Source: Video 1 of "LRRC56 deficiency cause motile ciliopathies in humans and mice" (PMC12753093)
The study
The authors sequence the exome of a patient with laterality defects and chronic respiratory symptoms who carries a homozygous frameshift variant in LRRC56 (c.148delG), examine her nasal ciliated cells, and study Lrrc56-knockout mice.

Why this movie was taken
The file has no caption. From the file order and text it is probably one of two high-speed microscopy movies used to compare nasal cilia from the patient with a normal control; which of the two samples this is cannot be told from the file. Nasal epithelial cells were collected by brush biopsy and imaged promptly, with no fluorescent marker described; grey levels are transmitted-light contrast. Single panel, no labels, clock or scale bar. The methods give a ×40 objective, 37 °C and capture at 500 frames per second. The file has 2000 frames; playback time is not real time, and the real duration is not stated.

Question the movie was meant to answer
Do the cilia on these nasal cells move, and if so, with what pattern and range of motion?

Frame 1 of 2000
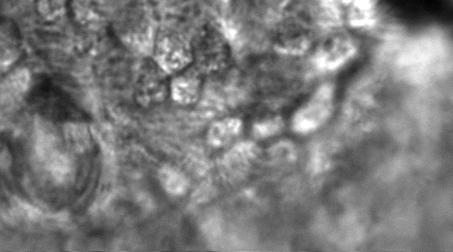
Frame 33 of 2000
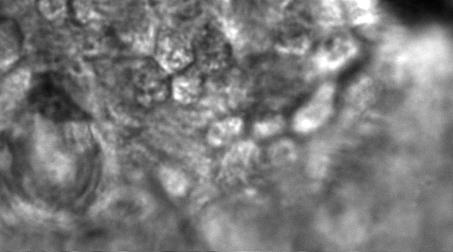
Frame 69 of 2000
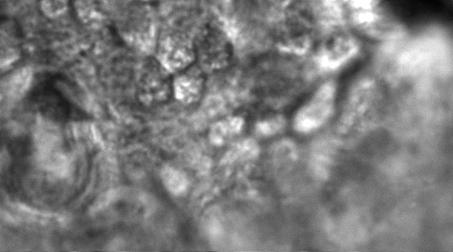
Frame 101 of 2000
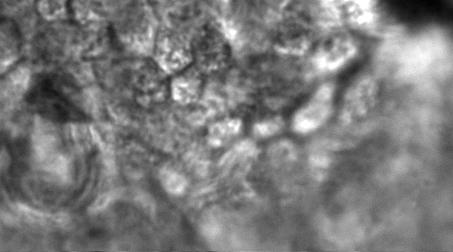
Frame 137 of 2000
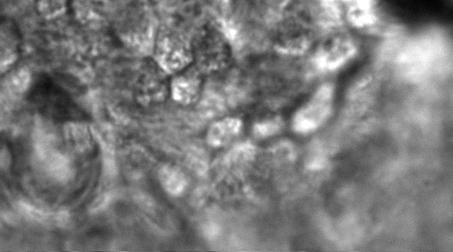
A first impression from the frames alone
Neighbouring ciliary groups in one clump keep steady rates that differ about eightfold. From the frames, measured periods are about 32 (rim), 75 (border layer), 135 (fold) and 250 frames (tuft), and none slows by the end. The ratios do not depend on the uncertain clock. All groups share the same medium and temperature, so the cause is probably local: dynein complement, ATP or calcium, brush injury, mucus load, or cell age. If the file's frames are 2 ms apart, only the rim (about 15 Hz) is near a usual nasal rate and the fold and tuft are very slow. A mosaic of fast and slow cells would be an unusual output for a uniform gene defect unless residual dynein-arm docking varies from cell to cell. Injury or clump variation could do the same.

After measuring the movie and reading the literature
Neighbouring nasal cells beat at very different speeds
In one clump of brushed nasal cells, nine separate patches each had their own rhythm, the fastest about eight times the slowest, though individual cilia could only be seen at the slower patches, and what causes the spread was not tested.

What could not be tested comes first. The files do not say whether this clump is from the patient or the control, and they hold no injury, mucus or dynein marker. The cause of what follows is therefore inference. Individual cilia are also not resolved in the fastest regions.

The first reader said that neighbouring ciliary groups in one clump keep steady but very different rates. In pixels that is right. I placed nine regions, and nine of nine had a different dominant rate, from 7.75 to 61.5 beats per clip, a 7.9-fold range. Eight of nine kept their rate within one beat between the two halves; the top edge, which mixes two rates, did not. Moving ciliary striae are visible in the tuft, central fold, bottom layer and border, spanning about 8 to 33 beats, or 4.2-fold. The rim and right-hand cloud show only a flicker, so the eightfold figure applies to local oscillations, and its ciliary source at the fast end is inferred. The reader's 75-frame period belongs to the upper-left fold; the straight border runs at about 60-66 frames.

One rhythm with harmonics is unlikely: regions have their own harmonic series, and the tuft has under 4% of its power at the rim's rate. Some results go the other way. The rim runs very close to three times the rate of the layer beside it, and the tuft and fold phases are somewhat correlated. Cross-talk between neighbours is possible, and some cell outlines jiggle passively by a fraction of a pixel.

Video 2, the one comparable movie, is almost uniform, with a coefficient of variation of 0.03. This is not due to its smaller field: three of three matched windows of the main movie stay at 0.53-0.73. Slower components exist in Video 2 but dominate at most 2.5% of pixels.

The reader's idea of uneven dynein docking needs this to be the patient's sample. Video 2, with its small arcs, better matches the authors' 'rigid and restricted' description, so this clump may be the control. A folded, partly injured brushing is the simpler guess: disrupted epithelium is reported to beat slower and healthy brushings contain dyskinetic areas.

The paper gives only a mean of 13.3 Hz and a beat-pattern description in the passages read; Figures 1, 6 and 7 and the available supplements plot no rates, and its CBF table was not available. The nearest opened paper, PMC6467870, already states that rate varies within a sample. What remains is one clump with an unusually wide spread.

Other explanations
(1) Cell-to-cell variation in residual outer-arm dynein from the LRRC56 defect (about 8%). For: lrrc56 loss depletes distal outer arms in frog (PMC12755065, abstract and passages). Against: sample unknown; Video 2, with small arcs (amplitude seen, not measured), looks more like the authors' 'rigid and restricted' patient, so this may be the control (about 55-60%, inference). 
(2) Mucus or other local load (about 15%). For: mucus lowered mean CBF to 2.4-5.1 Hz from 8.4-10 Hz in culture (PMC6467870). Against: no plug seen over the tuft; untested. 
(3) Shared rhythm, harmonics or coupling for some pairs (about 6%). For: 3:1 rim/bottom and 4:1 cloud/tuft-right near-ratios, tuft/fold residual correlation. Against: separate harmonic series and drift in other pairs. 
(4) Passive motion misread as ciliary at the fast end (about 15% for any one fast region). Even so, something nearby must oscillate at that rate. 
(5) Whole-field shake or frame artefact as cause of the spread (about 2%): local rates differ across the same frames. 
(6) Aliasing (about 2%): motion is smooth between images and harmonics fall in order.

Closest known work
Nearest opened: PMC6467870 (passages): CBF distributions across tiles of about cell size in human airway cultures, with variability 'within a given sample' stated and mucus-dependent slowing. Same: spread of rate within one sample. Left as new: only that nine local rates spanning eightfold coexist in one fresh nasal clump.
PMC10394421 (passages): pixel frequency maps and CBF distributions per field. Same: the measurement; differs: cultures, method paper.
PMC7545929 (passages): healthy brushings, mean 10.1 Hz, about 20% of edges with dyskinetic areas; no within-clump rates.
PMC8471803 (passages): cites Thomas 2009 on slower beating in disrupted epithelium; candidate cause only.
PMC3607980 (passages): automated CBF over many regions; respiratory 3-18 Hz across recordings.
PMC3934921 (passages): PCD samples mixing static and moving cilia; a mosaic, but not of several steady rates.
PMC10527713, PMC3562218, PMC11870595 (passages): storage stability, PCD beat pattern, ventricular domains; no eightfold rate spread in the passages.
PMC12755065, PMC11832119 (passages): Lrrc56 loss and dynein arms; no rate heterogeneity in the passages.

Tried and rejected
One fundamental with harmonics. Field-size explanation of the Video 2 contrast (3 of 3 matched windows keep the spread). Threshold dependence (same result at 0.15 and 0.25). Hidden fast beating in the tuft (3.8%). Whole-field shake (sub-pixel). Repeated frames. Claiming phase locking: 3:1 rim/bottom is near exact but spectra and residuals do not support it; 2:3, 2:1, 8:1 pairs are weak or drift. Could not be done: patient or control assignment, injury or dynein test, absolute clock, second clump. A check stopped from memory and was redone as a check.

